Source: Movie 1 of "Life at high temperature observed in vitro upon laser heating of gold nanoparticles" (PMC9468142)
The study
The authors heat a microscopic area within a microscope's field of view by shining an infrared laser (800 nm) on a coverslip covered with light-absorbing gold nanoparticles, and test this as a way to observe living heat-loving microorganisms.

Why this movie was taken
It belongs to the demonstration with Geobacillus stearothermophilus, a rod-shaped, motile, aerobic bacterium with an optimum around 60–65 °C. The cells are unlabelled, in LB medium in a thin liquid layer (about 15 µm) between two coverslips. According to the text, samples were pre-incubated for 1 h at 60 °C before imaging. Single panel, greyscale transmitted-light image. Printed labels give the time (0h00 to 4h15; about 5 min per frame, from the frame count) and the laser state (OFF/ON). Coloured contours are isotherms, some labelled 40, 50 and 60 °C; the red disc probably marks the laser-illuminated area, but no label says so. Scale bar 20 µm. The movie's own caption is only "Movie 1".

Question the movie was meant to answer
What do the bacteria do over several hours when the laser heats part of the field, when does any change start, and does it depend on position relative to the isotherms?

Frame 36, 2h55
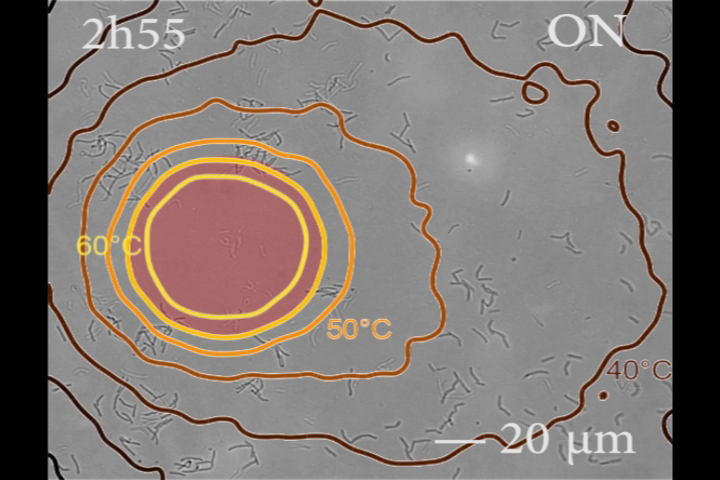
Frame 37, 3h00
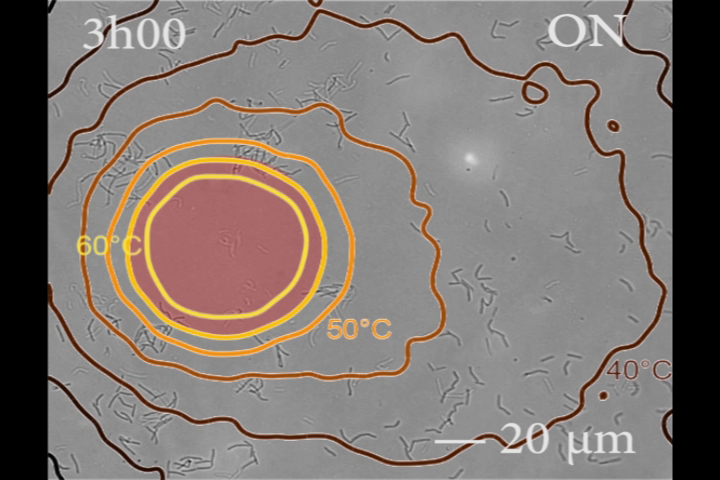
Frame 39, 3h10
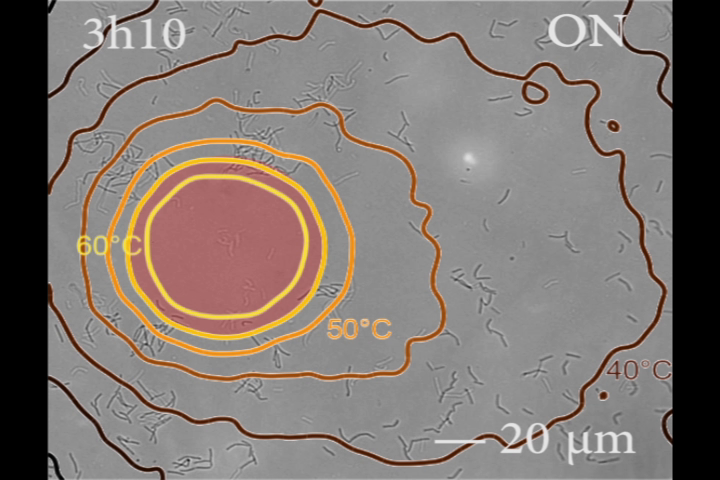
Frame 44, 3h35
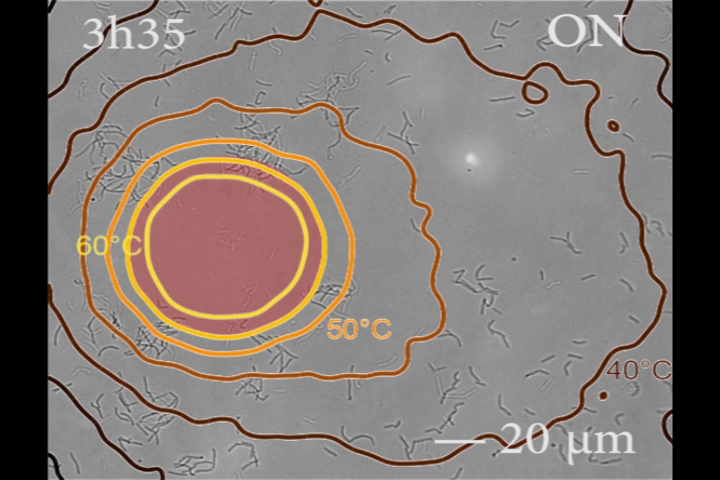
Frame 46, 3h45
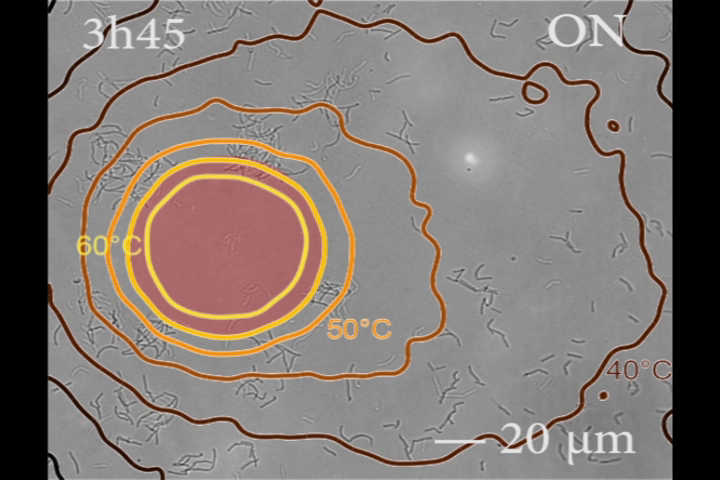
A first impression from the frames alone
Cells that stay attached inside 60 °C also fail to multiply after reheating, so dispersal alone does not explain the empty centre. In the frames, the central cluster gains rods during the first heating. After about 2h50 it holds nearly the same small branched shape to 4h15, with weakening contrast and no visible gain. The lower faint group also keeps only a few rods. These cells stayed for roughly one doubling time of the warm ring while ring colonies became denser. If the only problem were daughters leaving, the retained cells should still lengthen or divide in place. Established knowledge puts the optimum near 60–65 °C, so arrest here is unexpected. My inference is that second-heating cells at the centre are arrested or dying, from overheating beyond the drawn contour, oxygen shortage, or damage from the off/on cycle. Repeated division with immediate loss of one daughter could look similar at 5 min sampling.

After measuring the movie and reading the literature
Central bacteria dwindle in an overheated spot
After the laser is switched back on, the one cluster of heat-loving bacteria nearest the hot centre loses area and fades while three ring regions gain, most simply because the centre is probably near 70 °C, above this species' fitted growth limit, although the highest contour drawn is 60 °C.

What could not be tested comes first. The movies hold no viability test, no continuous run at Movie 1's power, no focal stack and no temperature map of the second heating. The cause is therefore inferred.

What is seen: of the three places named, one fits. The central cluster halves in detected area after reheating (683 to 345 px), while 3 of 3 ring boxes gain 1.6- to 1.9-fold, although one ring box gains only 1.1-fold after frames 34-38. Much of the central loss is early: rods shift and vanish in frames 30-34. After that, ridge length shows no trend (p 0.49) and the rods fade. A static speck and the lower group keep their contrast, so general defocus or overlay is not the reason; a height change of this cluster alone remains possible.

The lower group speaks against the claim. Its ridge length rises from about 36 to 62 px after frame 34, though area rises only 9%. The hooked cell is dark until frame 30 and is replaced by a pale arc of opposite orientation, so it cannot be counted as the same retained cell. Paleness is not death: pale cells multiply in Movie 3.

The reader assumed a centre at the optimum. Fig. S3, with the same isotherm shapes, shows about 70 °C there, with no contours drawn above 60. Movie 1 had a Gaussian profile. The fitted maximum is 66-67 +/- 3 °C, and Fig. S8's one cell at 70 °C, of six plotted, loses mass slightly. Lack of growth at the centre is then expected, and 'overheating beyond the drawn contour', one of the reader's own options, is the best supported.

Evidence against this reading: the same cluster rose weakly in the first heating (area 1.2-fold; ridge length p 0.14), and my Movie 4 measure is equivocal, with the central signal flat to frame 113 but 25% up by frame 127, against 38% in the annulus. By eye the Movie 4 rods near 70 °C persist without obvious multiplication.

Retained cells therefore do not all fail to multiply, and departure contributes. Off/on damage is weakly supported, because ring boxes had the same switch. The source paper, the nearest work opened, already plots non-growth at 70 °C in another movie. What is left is one cluster in one off/on movie, and a caution that the 60 °C label understates the centre.

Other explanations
1. Departure of daughters plus detachment on reheating (about 60% as a contributor, 20% as sole cause). For: most rods go in frames 30-34; thermophoresis from hot to cold is described. Against: remaining central rods show no length trend over frames 34-52 and fade. Untested: divide-and-leave between 5 min frames.
2. Off/on damage specific to the second heating (8%). For: weak gain first, none second. Against: 3 of 3 ring boxes had the same switch and gained; the paper's 70 °C cell fails to grow without an off phase. Untested: continuous control.
3. Oxygen or nutrient shortage (8%). For: no growth far from the coverslip hole. Against: denser ring colonies nearby gained at the same time. Not measured.
4. Focus, height or overlay artefact (5% for the whole effect). Against: static speck and lower group keep contrast. Still open: the cluster alone may have changed height, which would produce fading without biology.
5. Death or lysis against reversible arrest: cannot tell.

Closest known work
Nearest, opened: PMC9468142 (source). Fig. S8 has the same organism and method and one cell at 70 °C with no growth. Same: an attached hot-centre cell fails to gain while cooler neighbours grow. Differs: continuous heating, shaped beam, no off/on step. Left as new: only that one central cluster in Movie 1 behaves likewise after reheating, after a weak gain in the first heating.
PMC7372223 and PMC8383144 (opened, selected passages only): imaging of Sulfolobus at 70-80 °C; the passages seen do not address reheating or arrest above a bacterium's maximum.
PMC6829867 (abstract only): supraoptimal cell-cycle arrest in Chlamydomonas, where growth continues.
PMC9202378 (abstract only): a G. stearothermophilus strain growing best at 70 °C, so the limit depends on strain.
The literature search was limited and does not show absence in print.

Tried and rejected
A noise-normalised threshold falsely sent ring area to zero as colonies became dense; replaced by fixed thresholds. The far-field box was dominated by overlay and gave no usable control. Percentile contrast for the lower box included the contour line and was redone with it masked. Hook skeleton lengths are mostly noise. ON/OFF regression for overlay gain was too weakly correlated (r 0.17-0.35); the 0.73 gain in a check is an estimate from grey levels, which cancels in trends within frames 30-52. The Movie 4 area measure is equivocal and is no longer used as support. Pale contrast as a sign of death was rejected.

